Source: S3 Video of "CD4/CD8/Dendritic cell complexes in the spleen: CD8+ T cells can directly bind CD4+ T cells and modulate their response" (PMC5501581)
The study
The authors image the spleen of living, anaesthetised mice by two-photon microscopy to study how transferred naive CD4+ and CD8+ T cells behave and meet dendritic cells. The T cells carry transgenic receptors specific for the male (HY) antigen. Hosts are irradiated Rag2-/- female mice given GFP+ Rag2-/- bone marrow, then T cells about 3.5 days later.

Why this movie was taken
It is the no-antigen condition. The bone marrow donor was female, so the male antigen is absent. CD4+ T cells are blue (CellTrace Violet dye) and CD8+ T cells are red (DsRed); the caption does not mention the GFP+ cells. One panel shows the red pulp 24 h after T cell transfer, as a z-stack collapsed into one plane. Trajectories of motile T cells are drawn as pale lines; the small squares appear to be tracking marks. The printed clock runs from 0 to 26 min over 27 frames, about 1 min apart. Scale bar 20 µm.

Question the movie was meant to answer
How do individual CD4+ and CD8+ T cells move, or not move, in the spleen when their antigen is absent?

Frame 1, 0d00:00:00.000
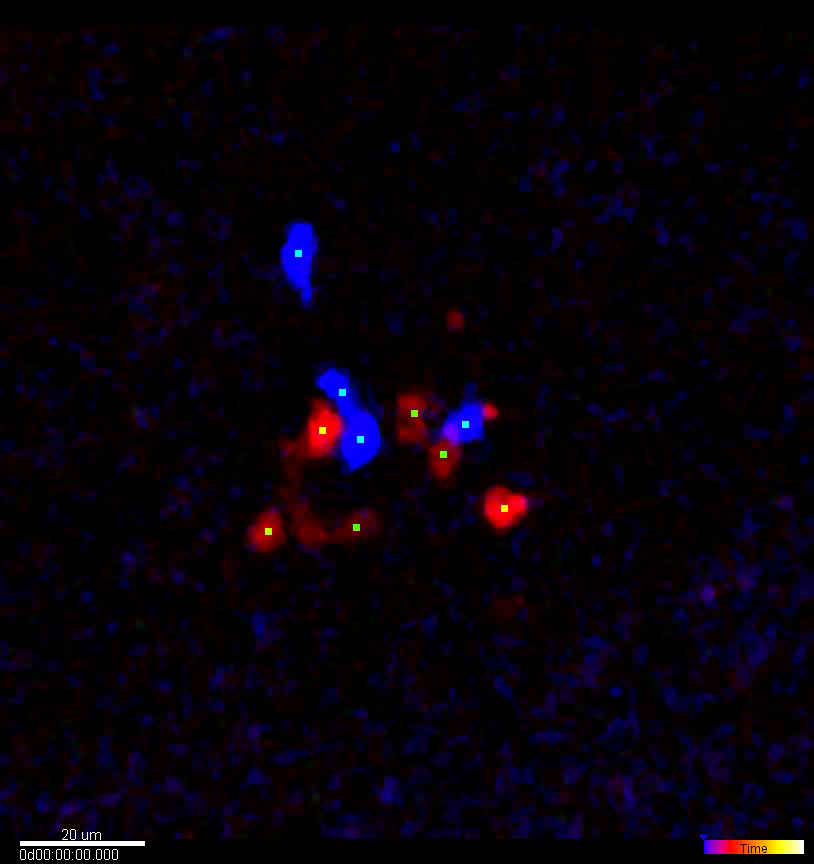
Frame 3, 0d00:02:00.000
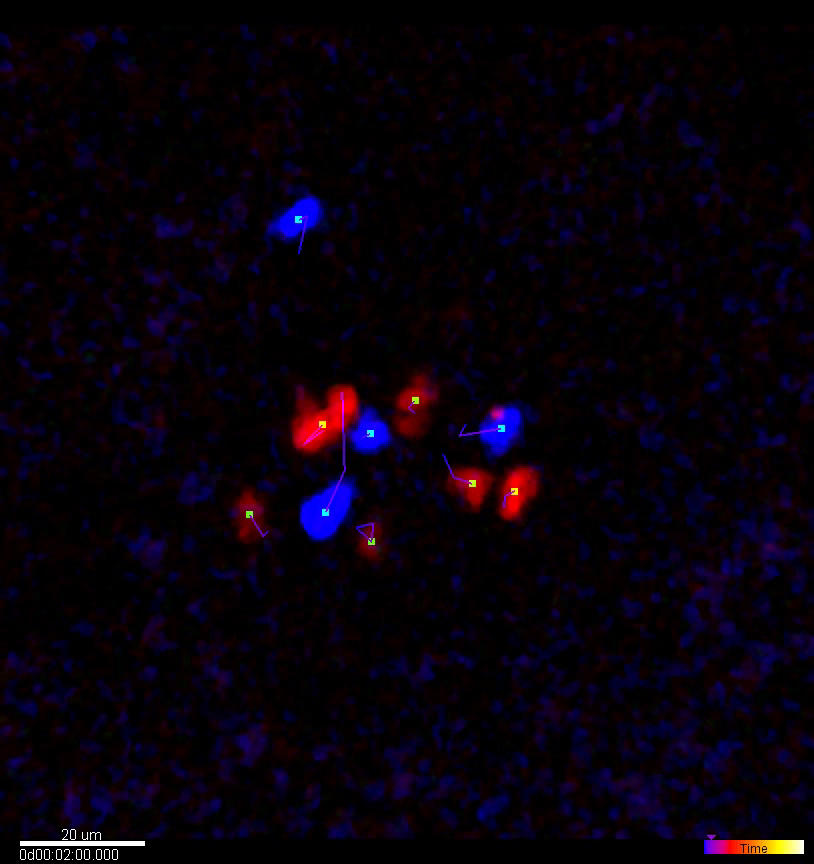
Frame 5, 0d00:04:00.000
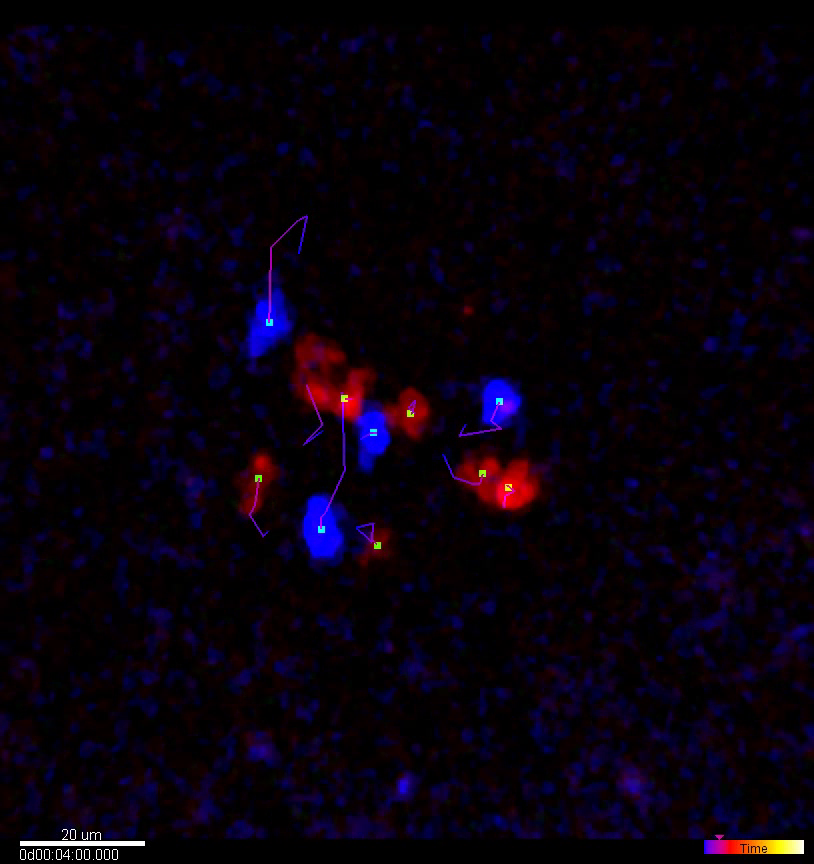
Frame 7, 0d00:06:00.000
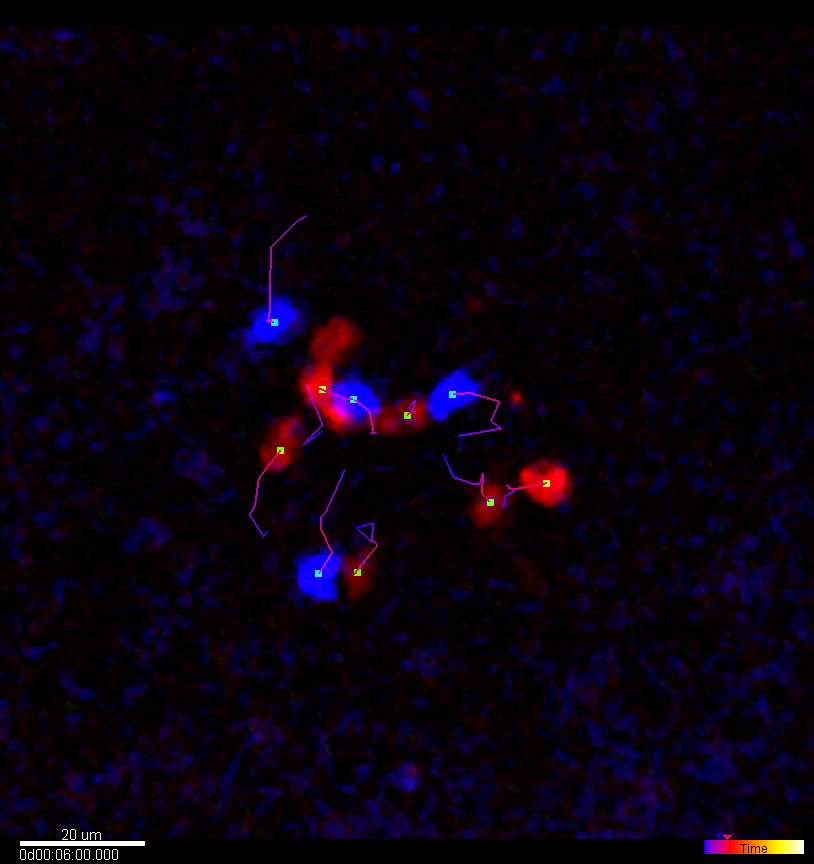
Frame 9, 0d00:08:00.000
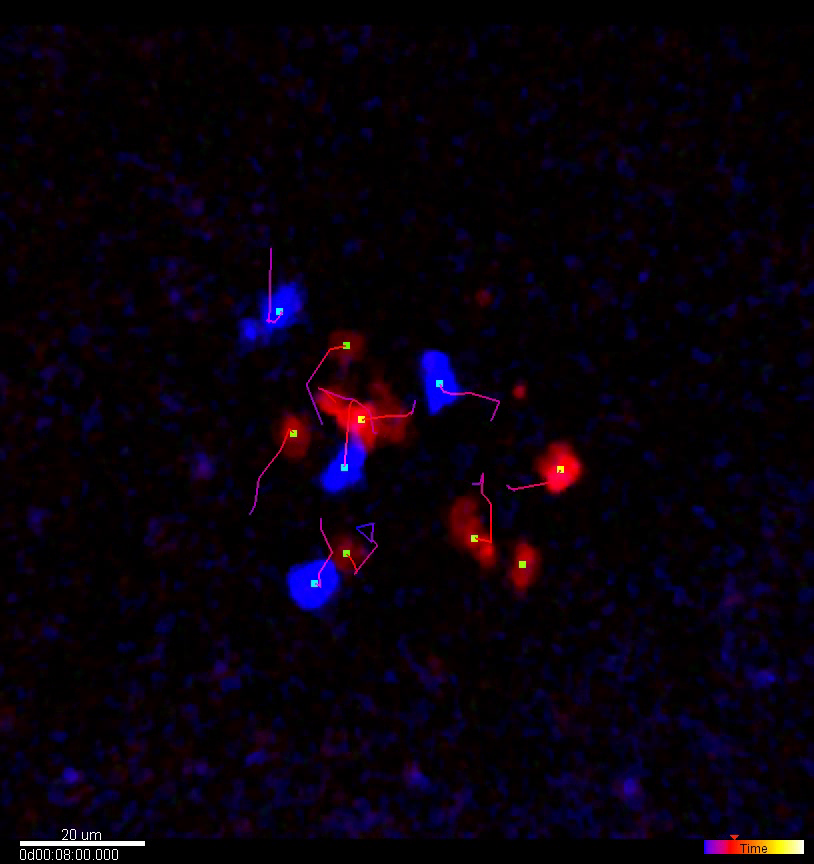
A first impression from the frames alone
Motile T cells stay in one small patch without antigen. Seen: nearly all labelled cells lie in a patch a few tens of micrometres wide in a field about 130 µm wide. They remain there for 26 min although many steps reach 5-15 µm per minute. The centre disperses (15-17 min) and re-forms (19-21 min), and the only clear excursion, by the CD4+ runner, turns back. Inference: free random walkers at these speeds would be expected to spread further, so something may retain them, such as a cord boundary, a perivascular or stromal niche, a chemokine source, or an undisplayed GFP+ myeloid cell. Such retention would be independent of male antigen. The field may have been chosen or cropped around a cluster, and cells could leave in depth unseen.

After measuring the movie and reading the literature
T cells linger in one spleen patch
With no antigen present, about ten moving T cells stayed within one roughly 45 µm patch of spleen for 26 minutes, but at their slow speed freely wandering cells would do nearly the same, so whether anything holds them there is not shown.

First, what failed: the displacement test for retention. My first linking gave a clear plateau (P = 0.004 against persistent walkers), but 3 of its 6 full-length tracks changed colour, meaning identities had swapped. With colour enforced, 20-minute displacement is 273 µm2 against 476 for persistent walkers (P = 0.10) and 307 for uncorrelated ones (P = 0.46), from 6 tracks. Unselected antigen-free fields do not exist among the movies, so selection cannot be tested.

What is seen is a patch. In this one antigen-free field, 8-11 tracked T cells per frame occupy the middle of a 130 µm view for 26 minutes. Radius of gyration is 17-20 µm for 18 minutes, rises to 26 µm when a CD4+ cell runs out, and ends at 22 µm. No bright cells are evident elsewhere, and drift of about 7 µm is not the cause. No track of 16 crosses a side edge, but simulated free walkers almost never do either. Three of six full-length tracks end 18-30 µm from their start.

Parts of the first report fall. Only 18-21% of steps reach 5 µm/min. The centre does not disperse at 15-17 min and re-form at 19-21; the order is reversed. The runner's return is real, but a CD8+ cell also goes out and back.

Some evidence still leans towards retention without needing identities. Late cells lie 5.2 µm from early positions, against 12.1 µm for persistent walkers (0 of 250 runs) and 9.1 µm for uncorrelated ones (P = 0.024). Area (P = 0.04) and spread ratio (P = 0.048) differ only from persistent walkers; final spread differs from neither (P = 0.08, 0.24). There is no significant inward drift at the edge. I call retention a coin toss.

The likely setting is ordinary. In the same antigen-free condition, Fig 5A and S3 Fig A-C show T cells gathered in compact or strip-like groups, with DCs mostly outside, and S1 Note says areas are chosen for containing cells. I infer a small T zone or a tract leading to one, despite the 'red pulp' caption; no stroma is visible to prove it. PMC7237890 already showed live splenic T cells restricted to T zones and perivascular tracks, though track cells travel one way. The source reports only speed and mean displacement for this movie.

Verdict: a real patch in one field, retention unproven, mechanism untested, ordinary anatomy likely. Stromal labelling of unselected fields with 3D tracks would settle it.

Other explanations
1. Slow walking plus field choice, no retention (about 0.45). FOR: 20-min displacement 273 µm2 versus 476 for persistent (P = 0.10) and 307 for uncorrelated walkers (P = 0.46), tracks linked by colour. Final spread is ordinary (P = 0.08 persistent, 0.24 uncorrelated). No inward drift at the edge (radial step -0.14 +/- 0.43). Paper's pooled CD4+ cells move 17.9 µm in 17.6 min, about what free walkers of that speed do (my arithmetic). AGAINST: versus persistent walkers spread ratio P = 0.048, area P = 0.04, site re-use 0 of 250; versus uncorrelated, only site re-use (P = 0.024) differs, and that model moves too little at 4 min (0 of 400 runs exceed the data).
2. Identity swaps make false confinement. Shown for the first linking: 3 of its 6 full-length tracks changed colour, and its P = 0.004 at 20 min fell to 0.10 once colour was enforced.
3. Hard round boundary of 28 µm: poor fit, spread and area at the top of the model (P = 0.98, 0.97).
4. Undisplayed GFP+ attractor (about 0.05). Female DCs formed no T/DC complexes and lie mostly outside T-cell groups; green is not displayed, so not excluded.

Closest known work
PMC5501581 (source, opened): antigen-free CD4+/CD8+ clusters at 24 h in fixed sections (Fig 5A, S3 Fig). Differs: static, white pulp; the movie is live and captioned red pulp.
PMC7237890 (Immunity 2020, opened in part; nearest outside paper): in live spleen most T cells are confined to the T zone or accumulate on perivascular tracks reaching into red pulp, attachment CCR7-independent and pertussis-sensitive. Same: motile naive T cells restricted to zones or strips. Differs: its track cells go one way (82% toward T zones), these go back and forth; its ordinary red-pulp cells barely move.
Left as new: only a live view of one mixed back-and-forth group in a Rag2-/- host.
Abstracts only: PMC13721799, stromal guidance in white pulp; PMC3447944, random-walk recirculation in lymph node.

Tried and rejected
My own first result, displacement plateau with P = 0.004 at 20 min: rejected, since enforcing colour in linking removed it. Background cross-correlation for drift: noisy, replaced by two specks. Strict mark detector missed early marks, replaced; a missed frame-13 mark was restored. Colour-consistent linking makes more fragments than the simulations (16 versus about 11 tracks), so dropouts are not fully matched. Inward bias at edge: none. S1 long-lag displacement: too few links. Green channel: only marks and lines. Search for lymphocyte aggregates in lymphopenic red pulp: nothing relevant.

